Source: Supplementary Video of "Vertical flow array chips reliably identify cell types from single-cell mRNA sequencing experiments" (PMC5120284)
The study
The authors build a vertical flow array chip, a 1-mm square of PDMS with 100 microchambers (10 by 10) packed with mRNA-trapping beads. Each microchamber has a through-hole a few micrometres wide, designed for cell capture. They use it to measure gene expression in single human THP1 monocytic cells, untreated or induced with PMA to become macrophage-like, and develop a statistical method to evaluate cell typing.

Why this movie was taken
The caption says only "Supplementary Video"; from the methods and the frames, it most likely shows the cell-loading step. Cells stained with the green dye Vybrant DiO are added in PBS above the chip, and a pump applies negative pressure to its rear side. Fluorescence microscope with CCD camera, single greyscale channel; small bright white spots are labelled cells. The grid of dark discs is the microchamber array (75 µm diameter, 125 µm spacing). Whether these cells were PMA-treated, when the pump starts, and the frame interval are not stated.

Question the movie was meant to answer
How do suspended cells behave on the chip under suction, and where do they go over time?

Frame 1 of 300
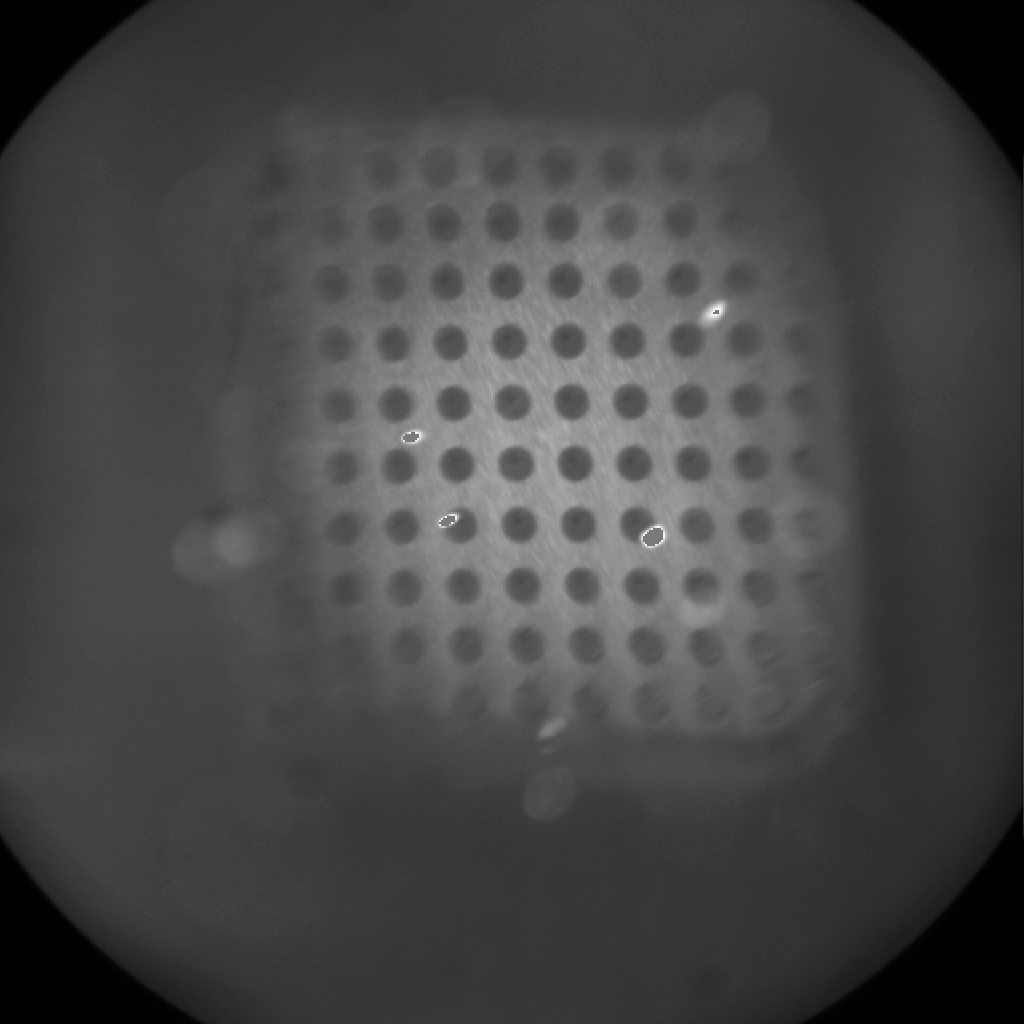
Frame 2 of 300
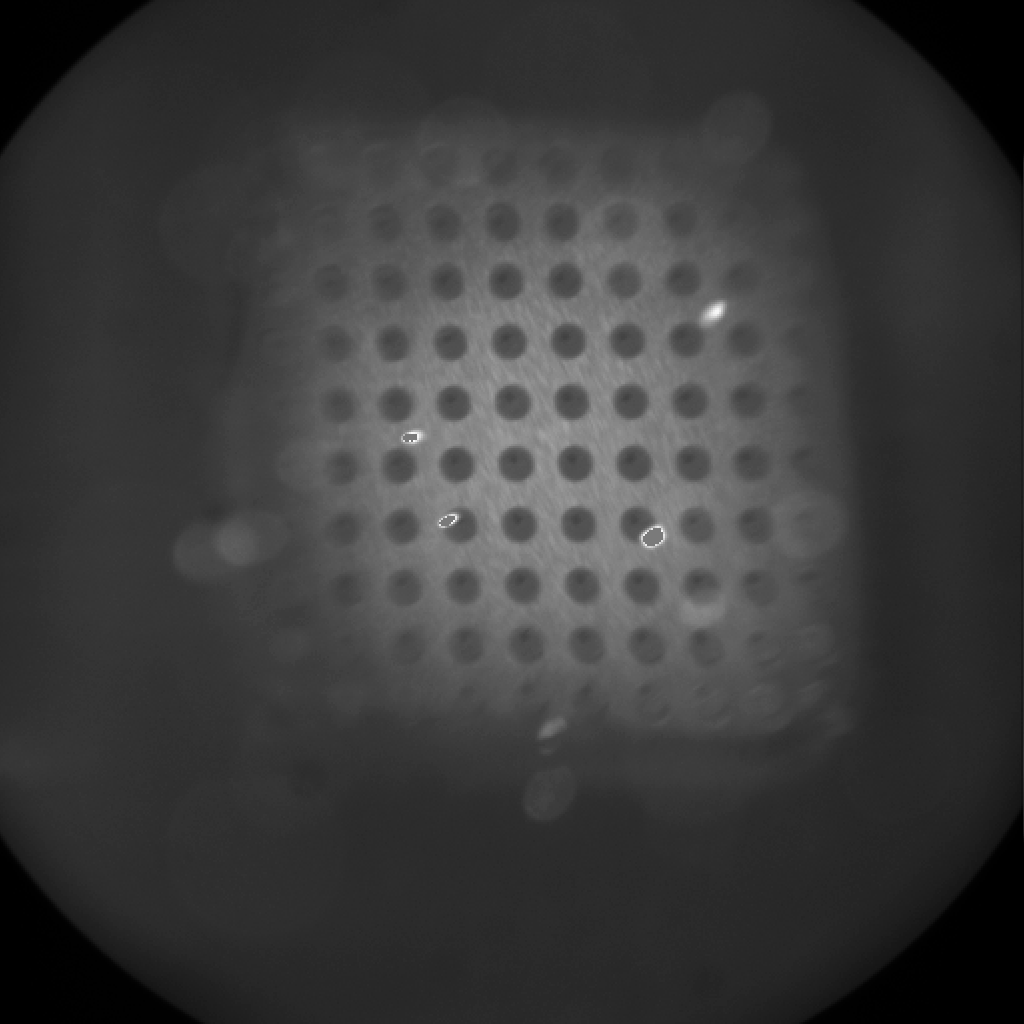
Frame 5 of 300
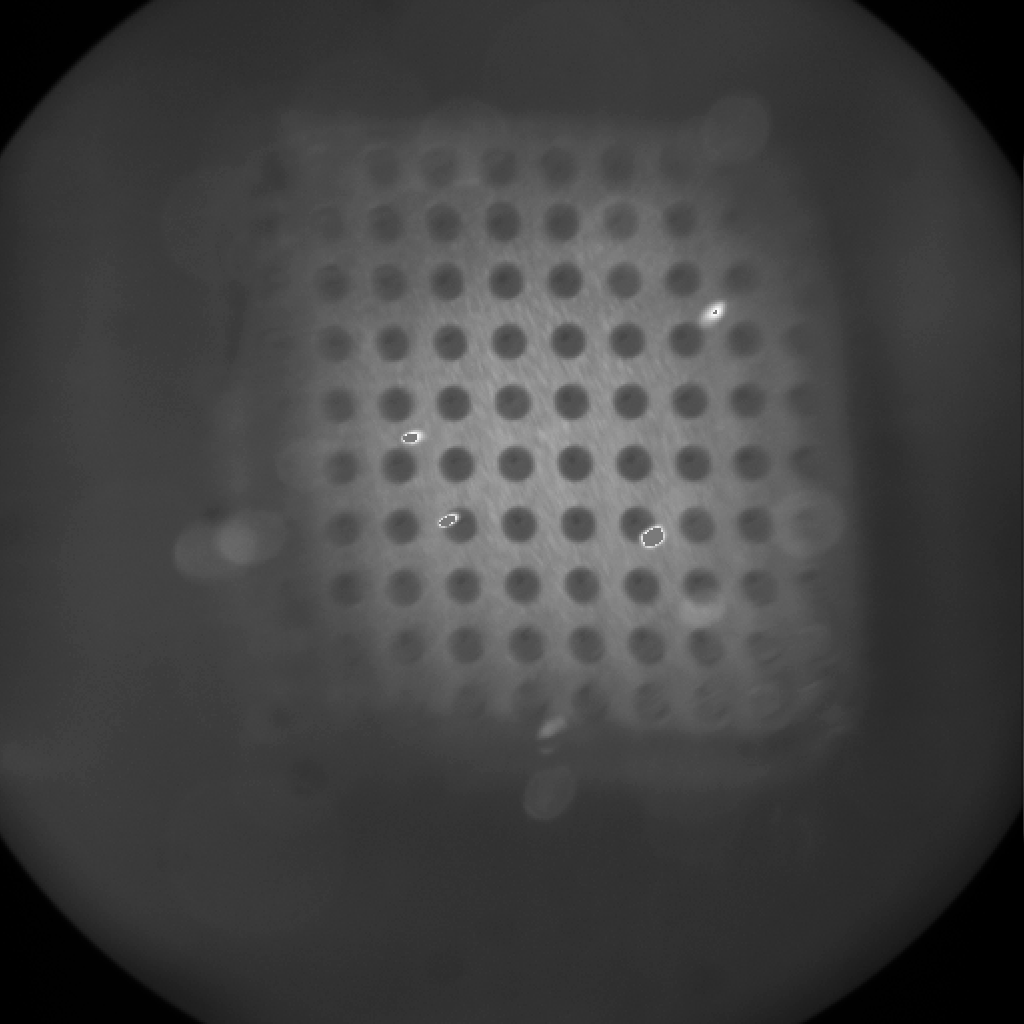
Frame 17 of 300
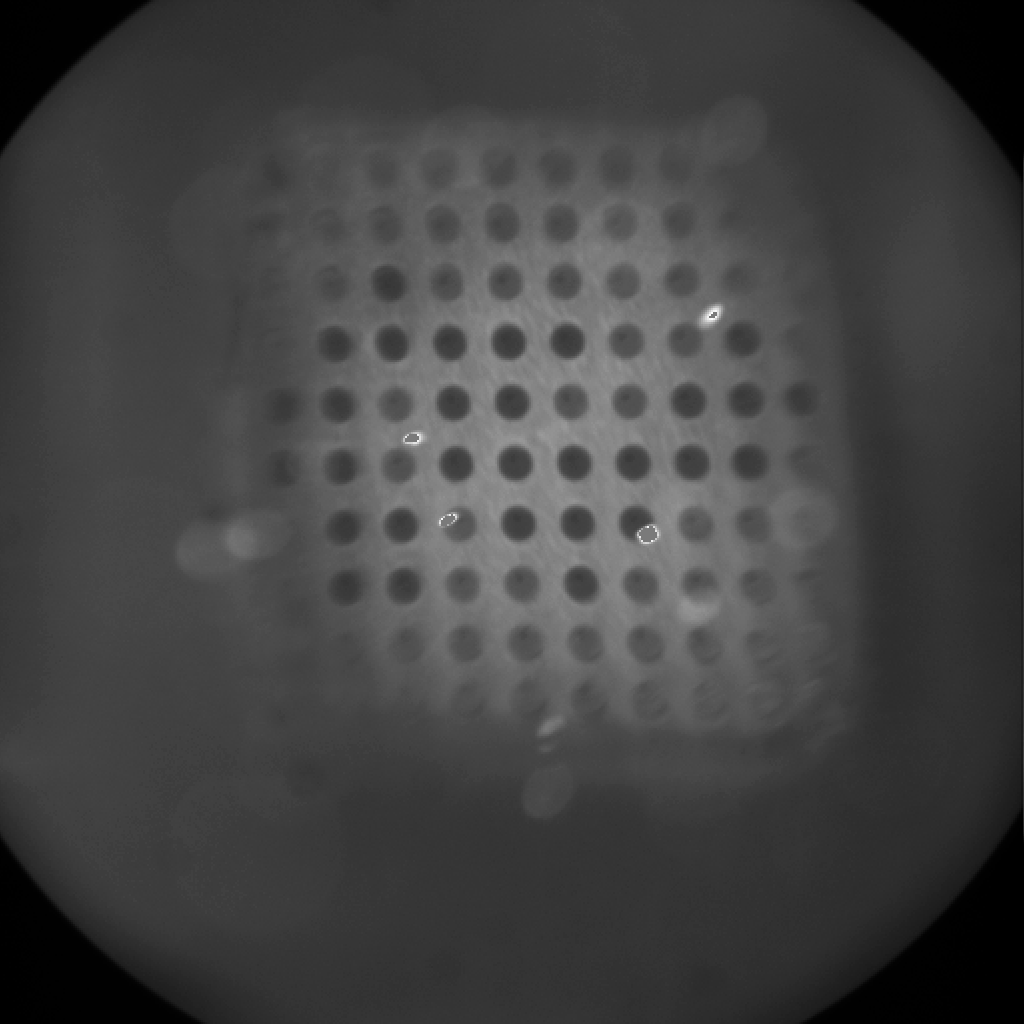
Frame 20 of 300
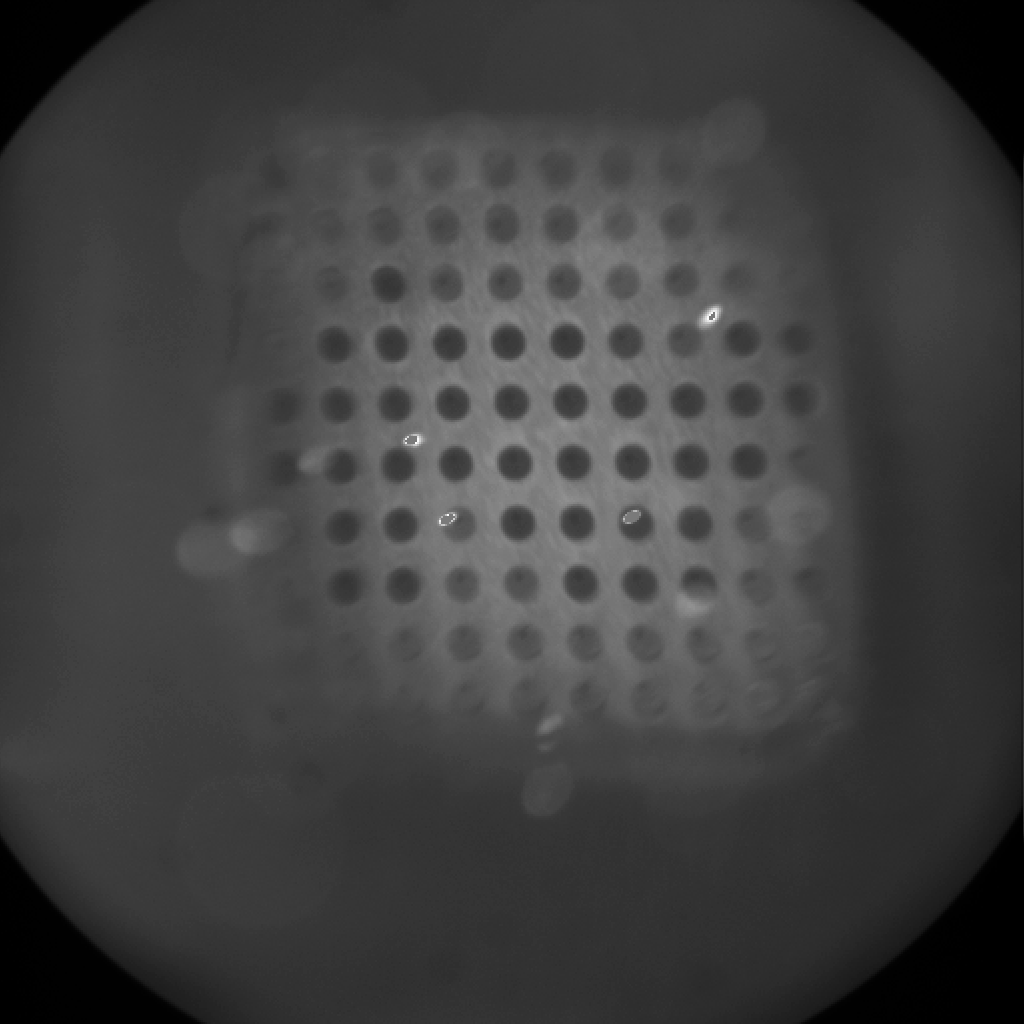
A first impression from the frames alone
The array first shrinks slightly, then enlarges unevenly, too much for simple bowing. Seen, by eye: row spacing falls by a few percent between about frames 17 and 42, as chambers darken and cells begin to move, then the grid grows steadily to well beyond its starting size. At the end spacing looks larger at the centre than at the side edges. The notes record about 11% growth from frame 42 and favour PDMS bowing. Inference: moving an elastomer sheet a little toward or away from a microscope should hardly change its magnification, and about 10% true strain would need very deep bowing that should defocus the centre strongly. A curved PBS surface acting as a changing lens while liquid is drained could explain the reversal, the centre-edge difference and the opposite focus changes together. If so, scale reports remaining liquid volume, and micrometre distances drift through the movie.

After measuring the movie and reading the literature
Draining liquid may act as a changing lens
While liquid is sucked through one chip, the picture of its grid of tiny wells first loses a skew and shrinks slightly along one axis, then swells by about 12% in the middle and less at the edges; a falling curved liquid surface acting as a lens is the likeliest cause, but this was not tested directly and stretching of the chip is not fully excluded.

The cause is untested: there is one movie, no view of the liquid surface and no rigid ruler beneath it. The nearest available substitute, the surroundings of the array, partly disagrees with the favoured reading.

The size change is real. I tracked the chambers through all 300 frames. Late in the movie 71 of 74 row spacings and 74 of 75 column spacings exceed their values near frame 35. Central spacing rises 12.5%, from 59.0 to 66.4 px, and edge spacings 4-9%. The early shrinkage needs a correction: 65 of 72 row spacings shrank but only 39 of 73 column spacings, while the grid lost a skew of over two degrees. It is mostly an unskewing, not a uniform shrink. Chamber diameter keeps its ratio to spacing, and the field stop stays put, so the camera did not zoom.

A concave liquid surface above the chip should make the array look small and compress its edges, fading as liquid falls. A fixed-radius surface predicts held-out frames to 7.9 um, with a fall of about 0.5 mm in 48 s. That rate is plausible given 2 ul absorbed within two minutes. The vanishing skew suits a surface settling as suction starts. Focus also fits: the centre blurs while the edges sharpen, yet two refocused states show nearly the same centre-edge difference, unlike a sheet bending further.

Against this, two other descriptions fit equally well: static barrel distortion plus scaling (7.7 um), and a stretched sheet clamped 2 mm from the centre (7.6 um). A sheet clamped close to the array fails (15.6-19.0 um), and a 2 mm clamp is hard to reconcile with a chip described as 1-mm square over a stack that includes a 0.7 mm porous membrane. But geometry alone does not decide. The lit edges moved only about half as far as the outer chambers, and a bright spot outside barely moved; their heights are unknown. Supplementary Fig. 9 draws a convex drop, the wrong sign for late growth.

I put the liquid lens at about 65% and chip stretching at about 17%. The paper passages and figures I read do not mention the effect. Liquid lenses in wells are known; I found no report of one changing during suction capture.

Whatever the cause, distances measured in this movie should be rescaled frame by frame to the 125 um grid. The paper's conclusions do not appear to rest on such distances (inference). A flat cover over the liquid would settle it.

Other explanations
1. PDMS stretching or bowing: about 17%. For: suction from below; features outside the array move less, as near a clamp; clamp radius 1.2-2 mm gives held-out 8.6-7.6 um, equal to the lens. Against: clamps close to the array fail (19.0 um at 0.65 mm, 15.6 at 0.75, 12.0 at 0.9), the fits need roughly 9-12% in-plane change, the chip is described as 1-mm square so a 2 mm clamp is hard to place, centre-edge blur does not diverge, and early skew is unexplained.
2. Static optical barrel plus another cause of scale change: about 10%. For: equal fit (7.7 um). Against: the barrel coefficient rises (0 of 150 resamples at or below zero), and the scale change still needs a cause.
3. Refocusing or stage movement as main cause: about 3%. Steps are 0.26-0.53 px of about 6 px.
4. Convex dome flattening, or a mix of dome and bowing: about 4%. For: Supplementary Fig. 9. Against: a draining dome should lose magnification, giving only the early shrinkage.
5. Camera zoom or rescaling: about 1%. Field stop and background fixed.

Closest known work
- PMC10082838 (opened, passages), nearest: Nienhaus et al. 2023 state that medium in microplate wells forms a liquid lens by capillary forces, worse in small wells. Same: proposed cause. Differs: loss of phase contrast in static wells. Left as new: a drifting image scale during suction in an open chip, if the lens is right.
- PMC13101962 (opened, keyword passage): porous microchamber arrays; the passage concerns meniscus-driven particle accumulation, not image scale.
- PMC11972447 (not opened): compensation of the same meniscus effect.
- PMC9317764 (not opened): meniscus refraction makes a dark ring around confined drops.
Searches on magnification under draining or evaporating liquid gave no direct match.

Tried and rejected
- Earlier argument that widening of the whole array excludes a clamped sheet: withdrawn, because a clamp well outside the array fits as well as the lens.
- Cell-chamber parallax for bowing direction: slopes vary between frames, scatter 2.5-7.7 px; undecided.
- Unbounded joint lens fit ran to a meaningless radius; replaced by bounded fits. Block-wise fits gave radius 1.30 falling to 1.10 mm, so constancy is approximate.
- Chamber diameter in blurred frames: biased (ratio 0.416 at frame 61), only sharp frames used.
- Other background patches: correlation 0.46-0.54, not used; one of them gave a shift of about 4 px.
- Absolute depth: degenerate with pixel size.

